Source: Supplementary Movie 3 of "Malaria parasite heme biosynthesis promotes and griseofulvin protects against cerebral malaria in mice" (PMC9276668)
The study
The authors work with Plasmodium berghei, a rodent malaria parasite, growing in mouse red blood cells. They compare wild-type parasites with knockouts lacking the first (ALAS) or last (ferrochelatase, FC) enzyme of the parasite's own heme synthesis pathway. They examine hemozoin, the pigment parasites form in the food vacuole from the heme released when they digest host hemoglobin.

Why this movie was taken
It is one of three matching live recordings: wild type (Movie 1), ALAS knockout (Movie 2) and FC knockout (this one). It shows live red cells from mouse blood infected with the FC knockout. There is no fluorescent marker; the single grey panel looks like differential interference contrast (DIC), though the paper does not name the mode for this movie. 100x objective, acquired at 15 frames per second; no clock or scale bar is visible in the frames supplied. A white arrow marks one cell at the start; the paper does not explain it.

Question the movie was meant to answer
What do hemozoin content and movement look like inside live red cells infected with parasites lacking FC?

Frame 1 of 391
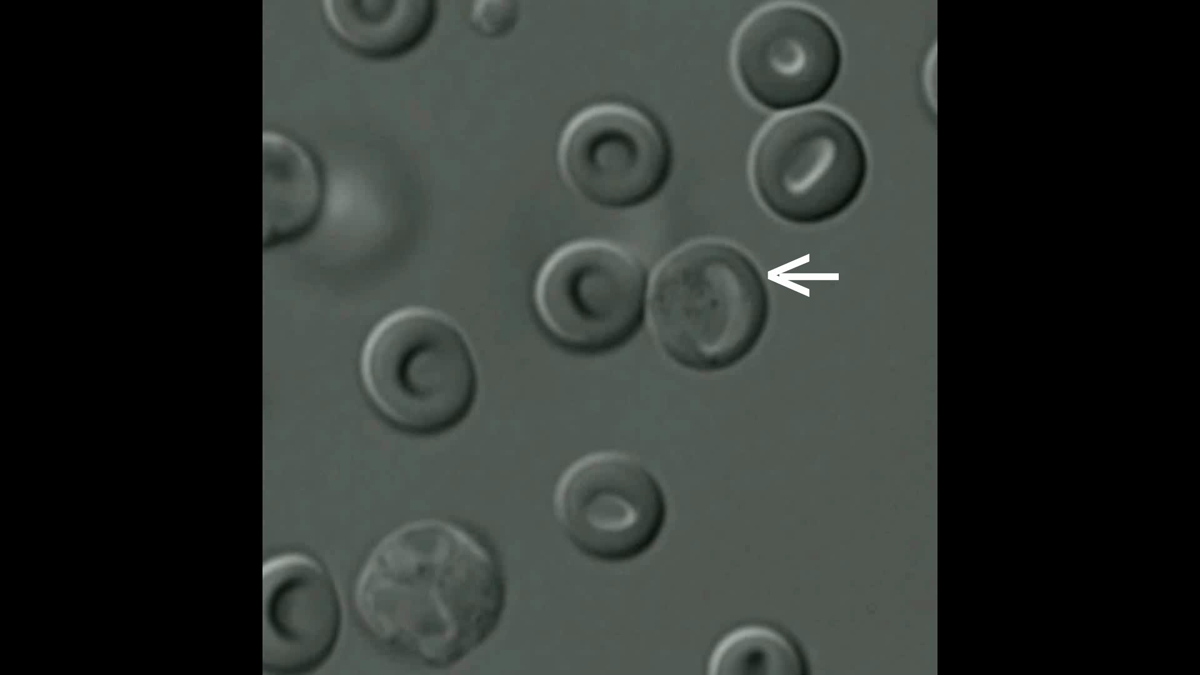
The arrowed red cell most likely houses a growing FC-knockout parasite: a granular body with small dark specks occupies much of its interior, beside a smooth, curved zone that is probably remaining host cytoplasm or the displaced dimple. Most neighbours look uninfected, with the smooth interior and central dimple of a biconcave disc. The large, mottled cell elsewhere in the field could be a heavily infected red cell or a leukocyte; this frame cannot settle which.

From other work, blood-stage parasites engulf host hemoglobin and digest it in an acidic food vacuole for amino acids and space to grow. This releases toxic heme, which they crystallise into hemozoin. In living parasites these crystals often jostle and tumble in the vacuole fluid. Parasites also make their own heme, with FC inserting iron into protoporphyrin IX at the last step. Losing FC blocks that route but leaves hemoglobin as a heme source, so the movie asks how much hemozoin still forms and whether it moves.

The specks in the arrowed cell are probably hemozoin, and they look sparse and fine rather than forming a dense pigment mass. Parasite stage and focus also affect that impression, so judging a deficit needs the wild-type movie, and motion needs later frames.

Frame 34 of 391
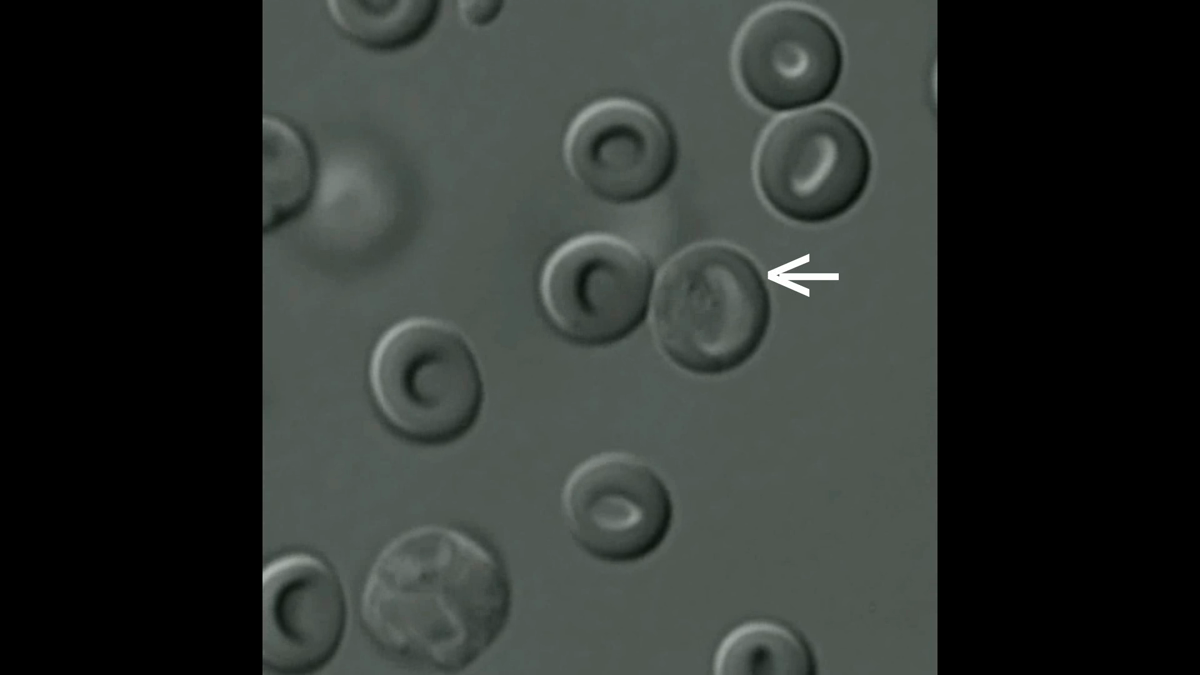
Over about 1.3 seconds (the file repeats two of every five frames, so 15 exposures per second play back at 25 frames per second), the arrowed FC-knockout parasite keeps its overall layout, while the pattern of its probable hemozoin specks changes. Scattered specks give way to a compact dark grain near the upper end of the smooth curved zone, then to a softer patch there, with a small grain back in the granular region by the end. The curved zone itself holds its shape. Growth or new crystal formation would be far too slow to explain this. Small crystals jostling in vacuole fluid under thermal agitation could shift this fast, and that is the likeliest cause, but not yet proven. The mottled cell also loses some of its fine dark specks, so a slight focus change or cell tilt could account for part of the fading.

The fading therefore should not be read as pigment loss. Neighbouring, apparently uninfected red cells drift slightly and their dimples change shading, consistent with flexible discs tilting in suspension. Most interiors stay smooth, although the red cell touching the arrowed one shows a faint speck near its far margin by the end.

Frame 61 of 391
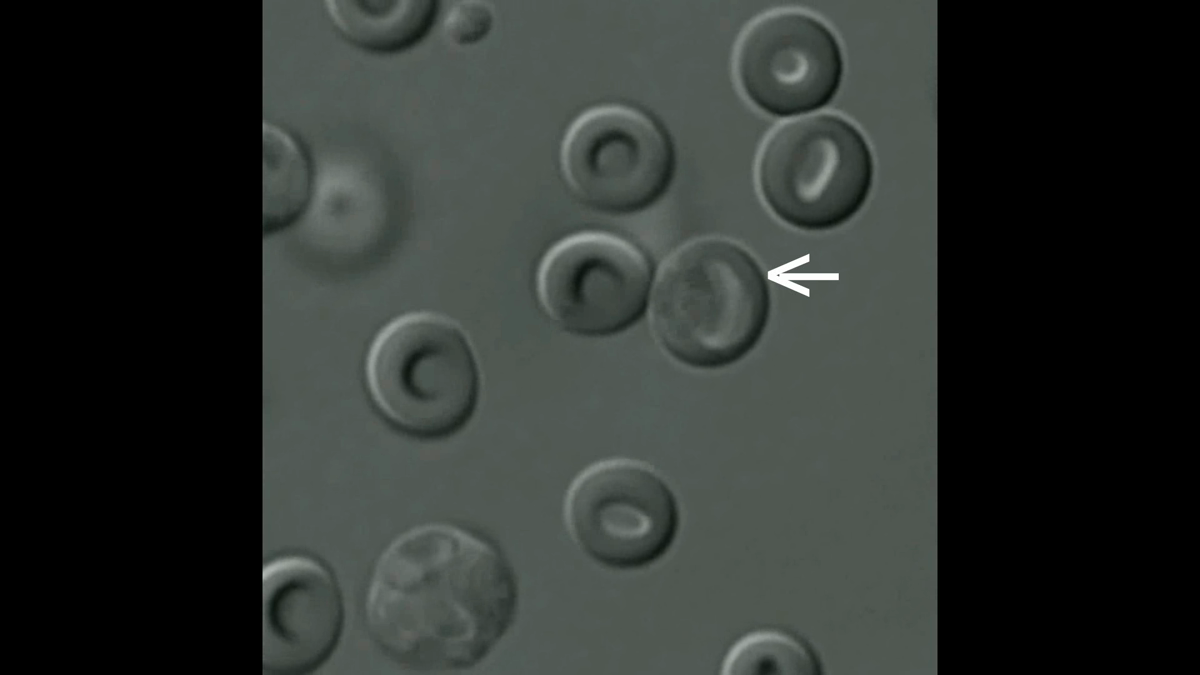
The arrowed FC-knockout parasite keeps small particles, probably hemozoin, in continual short-range motion. Over about 1.1 seconds a dark, elongated grain stays near the upper end of the smooth curved zone, changing shape as if turning, while fainter specks elsewhere in the granular region regroup with no steady direction. The curved zone keeps its place and the cell drifts by only about 5% of its diameter, so tilt alone explains this poorly. Thermal jostling in food-vacuole fluid is the likeliest cause. If so, losing FC has not left these particles locked in place, and heme from digested hemoglobin probably supplies the crystals: FC-knockout P. berghei is known to put hemoglobin heme into hemozoin (PMC3731253). The grains look softer by the end, but focus or cell tilt may contribute, so this says nothing about pigment amount.

The red cell touching it shows fine dark specks more clearly near its margin farthest from the arrowed cell. These could mark a small parasite or particles on its surface. The mottled cell's pale compartments shift slightly, probably through turning, leaving its identity open.

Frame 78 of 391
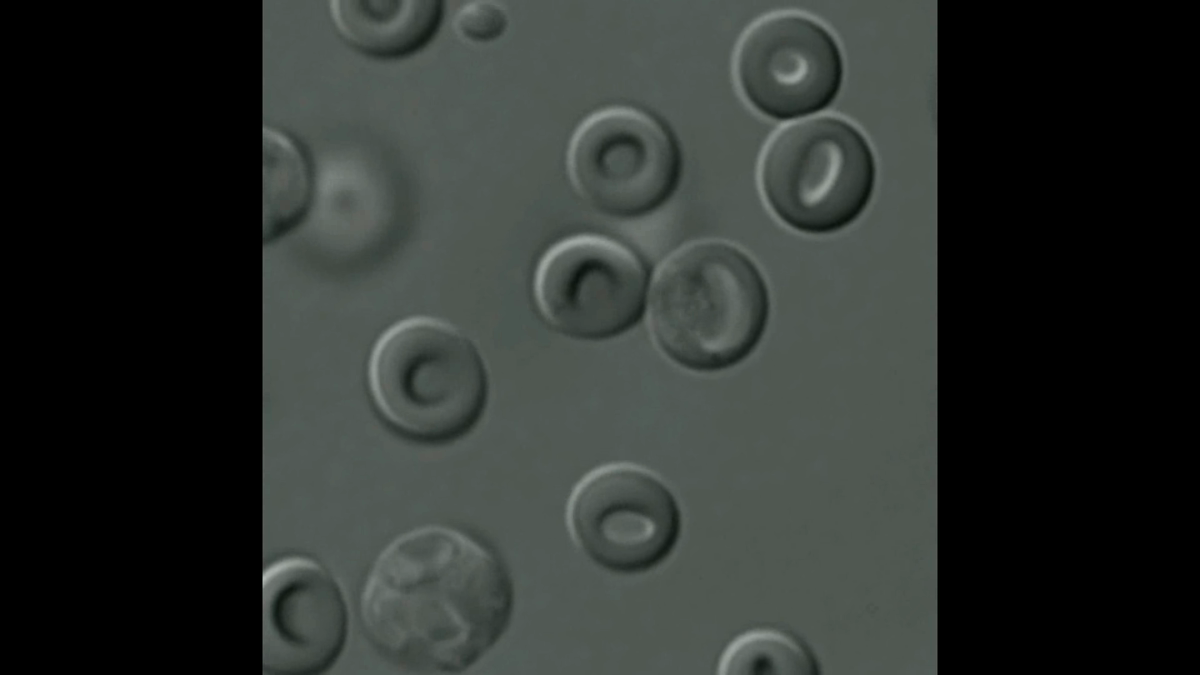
The FC-knockout parasite in the arrowed cell (the arrow itself has now gone) still holds mobile particles, probably hemozoin. Over about 0.7 seconds its specks keep changing arrangement with no net direction: the soft patch near the upper end of the curved zone sharpens again, and a separate dark grain appears against the zone's inner edge. Their return supports the view that the earlier fading was not pigment loss: crystals tumbling or moving in depth, with some focus change, can hide and reveal them this fast.

The specks stay on their side of the smooth curved zone, so something probably confines them. Their wide spread may mean several small pigment vesicles rather than one large vacuole; P. berghei is known to carry pigment in small digestive vesicles that fuse only at the end of growth in the red cell (PMC7368307), but no vacuole membrane can be traced here.

The specks in the touching red cell blur into a dark smudge at the same margin as that cell tilts, so its nature stays open. Near the upper red cell, the small free body changes from round to oval as it drifts, consistent with a tumbling platelet or cell fragment.

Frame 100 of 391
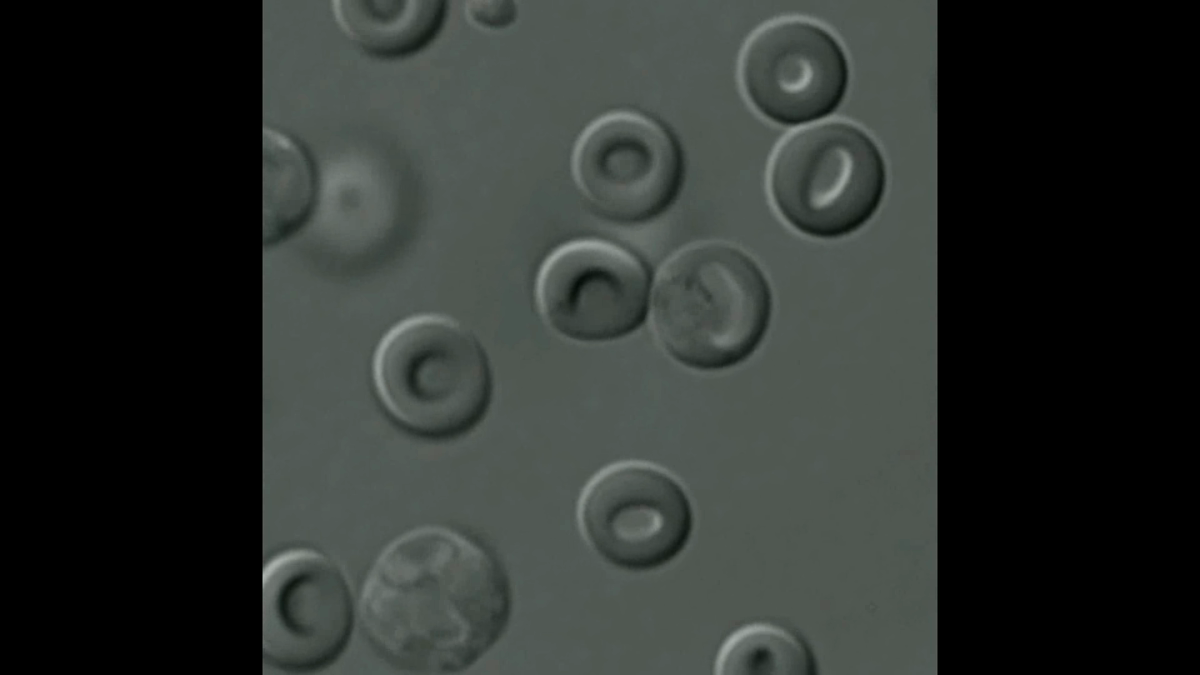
The FC-knockout parasite gathers its most visible probable hemozoin into a line. Over about 0.9 seconds, dark grains beside the smooth curved zone draw out within the first quarter-second into a short, broken streak along the zone's inner edge, which then keeps changing shape but lasts to the end, while the rest of the granular region looks paler. A separate dark mark shows briefly near the zone's lower end. The streak is probably several jostling crystals or crystal-bearing vesicles lined up at that edge, since hemozoin could not grow or dissolve this fast.

The curved zone also changes this time: its upper end bends toward the granular region. The host cell may be tilting or flexing, and a shape change by the parasite is possible, but a small focus shift would look similar. Tilt could also deepen shadow along this edge, so not all of the streak need be pigment. The grains still do not cross into the zone, which supports confinement, although no enclosing membrane is visible.

Nearby apparently uninfected cells drift and their dimples reshape gently, as tilting discs would, without comparable grain rearrangement. Passive cell movement alone therefore explains the parasite's changing pattern poorly.

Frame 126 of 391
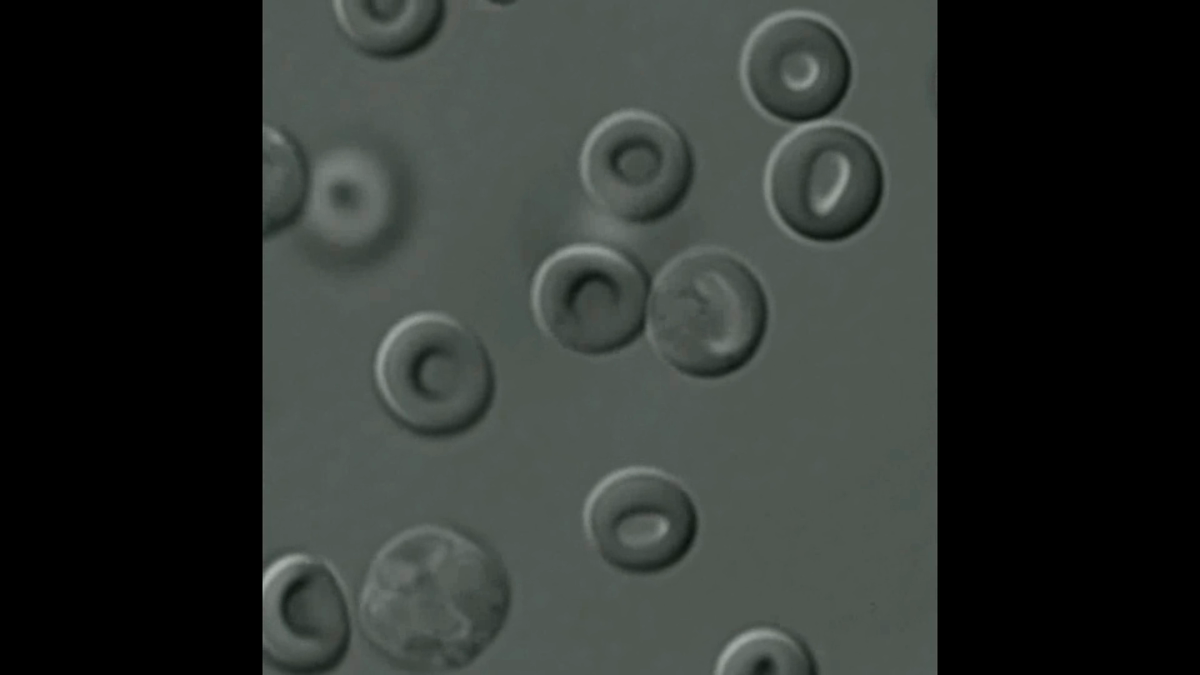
The FC-knockout parasite keeps its probable hemozoin moving, but much of the visible motion now recurs in one place. Over about one second, the broken streak beside the curved zone loosens into scattered grains, then a shorter dark group gathers again near the zone's upper inner edge, while the rest of the granular region turns paler. Its return at nearly the same site suggests that a vacuole or pigment vesicle there may hold several crystals that jostle within it. A fixed fold at the zone's edge could also add dark contrast, and no membrane is visible.

The touching red cell changes from a flattened oval to a rounder outline, and its dimple looks more even, as a disc tilting toward face-on would. The dark patch near its far margin weakens with this turn but does not vanish, so shading explains only part of it. Both cells stay in contact and drift slightly together, yet only the arrowed cell's grains rearrange. The blurred red cell near the field edge shows a clearer central dimple, as if settling toward the plane of the others.

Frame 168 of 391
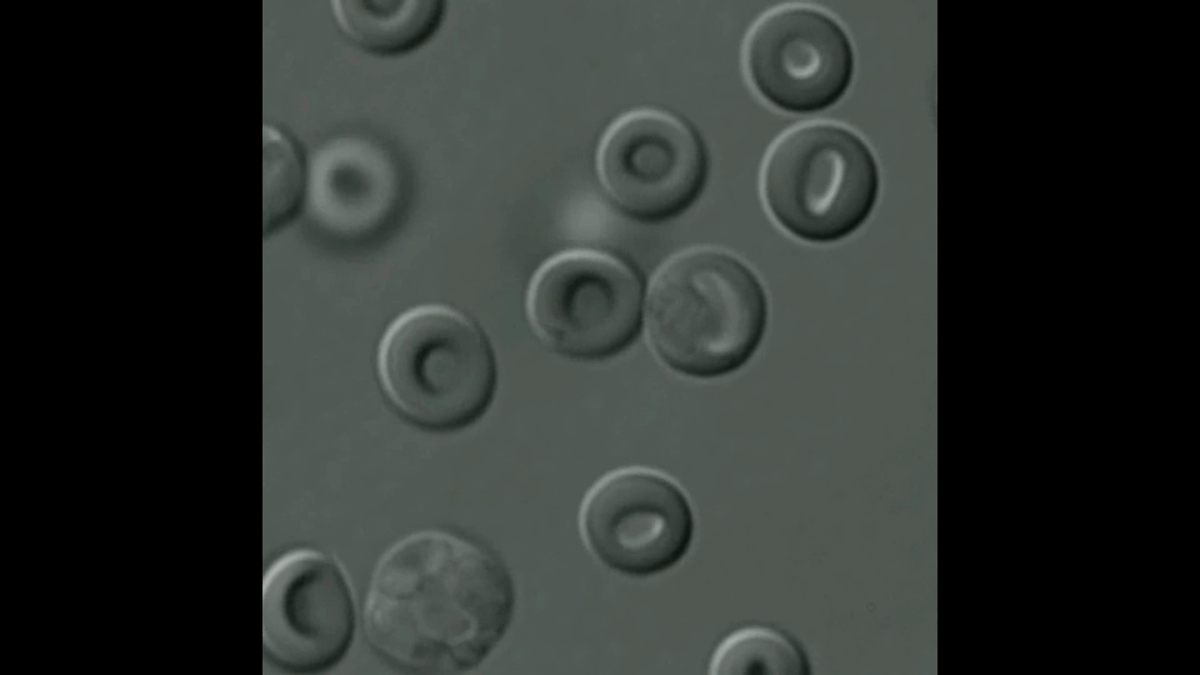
The FC-knockout parasite keeps redistributing its probable hemozoin, and this time the grains spread rather than gather. Over about 1.7 seconds the dark streak beside the curved zone persists, then breaks up, the granular region softens, and by the end fine specks are clearest toward the side touching the neighbouring red cell. The curved zone stays nearly unchanged, so a fixed fold explains the streak poorly. Grains now show across most of the granular region, which fits several mobile pigment vesicles, or crystals in a wide vacuole, better than a single small compartment; jostling in depth or slight defocus would also blur them at times. A faint small speck also shows on the host-cell side of the curved zone late on; it is too weak to identify, and no grain is seen crossing to reach it.

The touching red cell again shows a small dark speck with a pale edge near its far margin, distinct in several moments while its dimple stays even. A small parasite with pigment, or a particle on the membrane, is more likely than shading, though these views cannot separate them. The blurred red cell near the field edge sharpens into a ring with a dark dimple while its neighbours stay in focus, so it is probably settling.

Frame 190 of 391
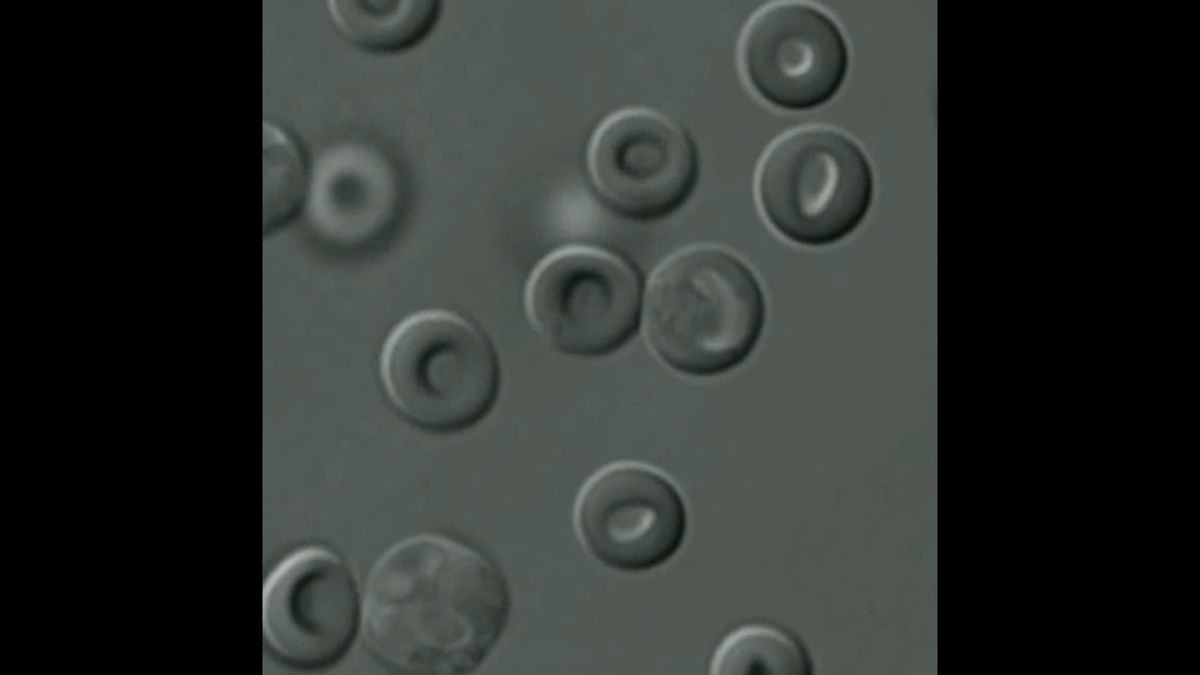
The FC-knockout parasite goes on jostling its probable hemozoin, with no net direction over about 0.9 seconds. A few distinct dark grains appear in the middle of the granular region early on, regroup there, then soften into a faint, fine mottling by the end. Grains now stand out away from the curved zone, which hardly changes, so the crystals or pigment vesicles are not tied to the site where the streak recurred. The mottled cell's internal detail also softens at the end, so a focus drift probably contributes to the late fading, though less easily to the earlier regrouping.

The touching red cell's far-margin speck blurs as a small notch opens in its outline there, while its dimple stays much the same. A local membrane pit or fold, seen edge-on as the cell turns slightly, is now at least as likely as pigment or a surface particle. An attached particle or small parasite distorting the margin remains possible.

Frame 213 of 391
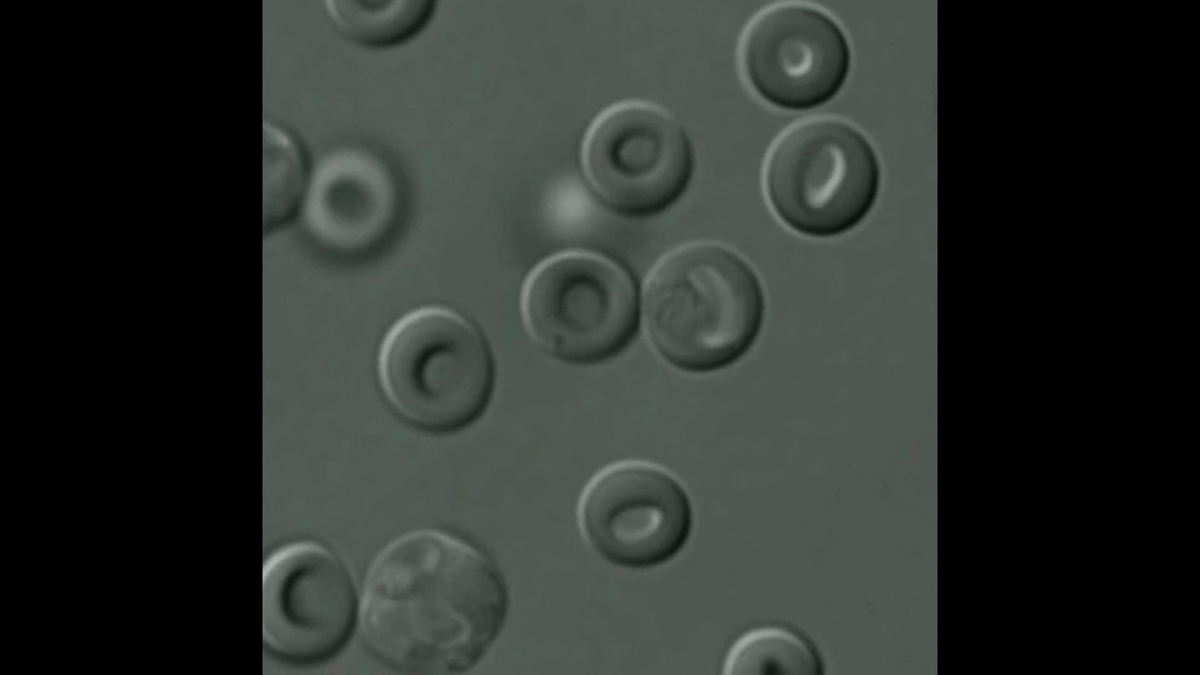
The FC-knockout parasite still moves its probable hemozoin without net direction. Over about 0.9 seconds, indistinct mottling gives way to a few sharp dark grains between the centre of the granular region and the curved zone. They change spacing within fractions of a second, then fade into faint curved outlines. Single grains that sharpen and vanish while the curved zone stays steady fit crystals tumbling or moving in depth better than whole-cell tilt. The faint outlines could be vesicle edges, but they are too brief and weak to identify as membranes.

The touching red cell loses its notch as its outline rounds, and a compact dark speck appears at the same site and persists as the cell shifts slightly. Notch and speck are therefore probably one structure seen at different tilts: a membrane pit, an attached particle or a small parasite at the margin. Unlike the arrowed cell's grains, it keeps its place in the cell, so it gives no sign of free-moving pigment.

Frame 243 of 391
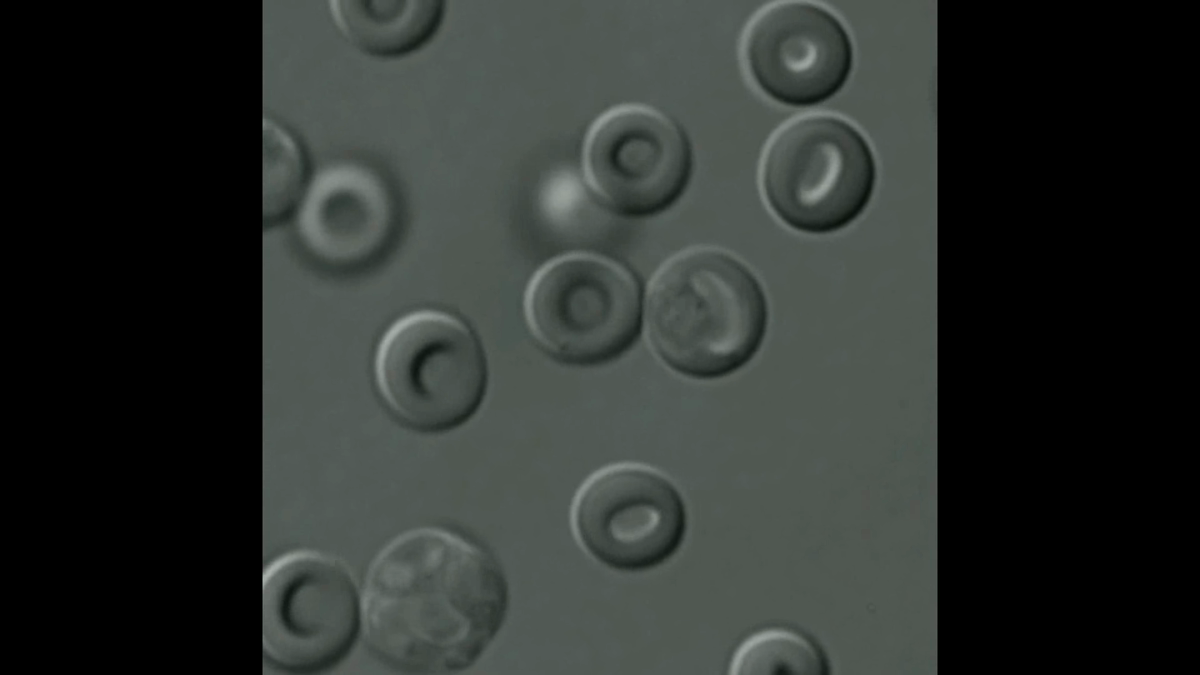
The FC-knockout parasite again brings probable hemozoin into view close to the upper inner edge of the curved zone. Over about 1.2 seconds, a dark grain appears there after the first third of a second, darkens sharply, and then loses some of its contrast by the end without leaving the spot, as broader mottling shows across the granular region. Dark grains have now gathered at this site several times, so a crystal-bearing vesicle may be lingering there, although grains elsewhere show that pigment is not limited to it. A crystal turning or moving in depth would explain the rise and fall in contrast, since the curved zone barely changes.

In the touching red cell, the speck slides slightly closer to the margin and shrinks to a faint mark while the dimple stays even. A feature fixed at the membrane would do this as the cell rolls slightly, so a pit or attached particle now seems likelier than internal pigment, though a small parasite is not excluded.

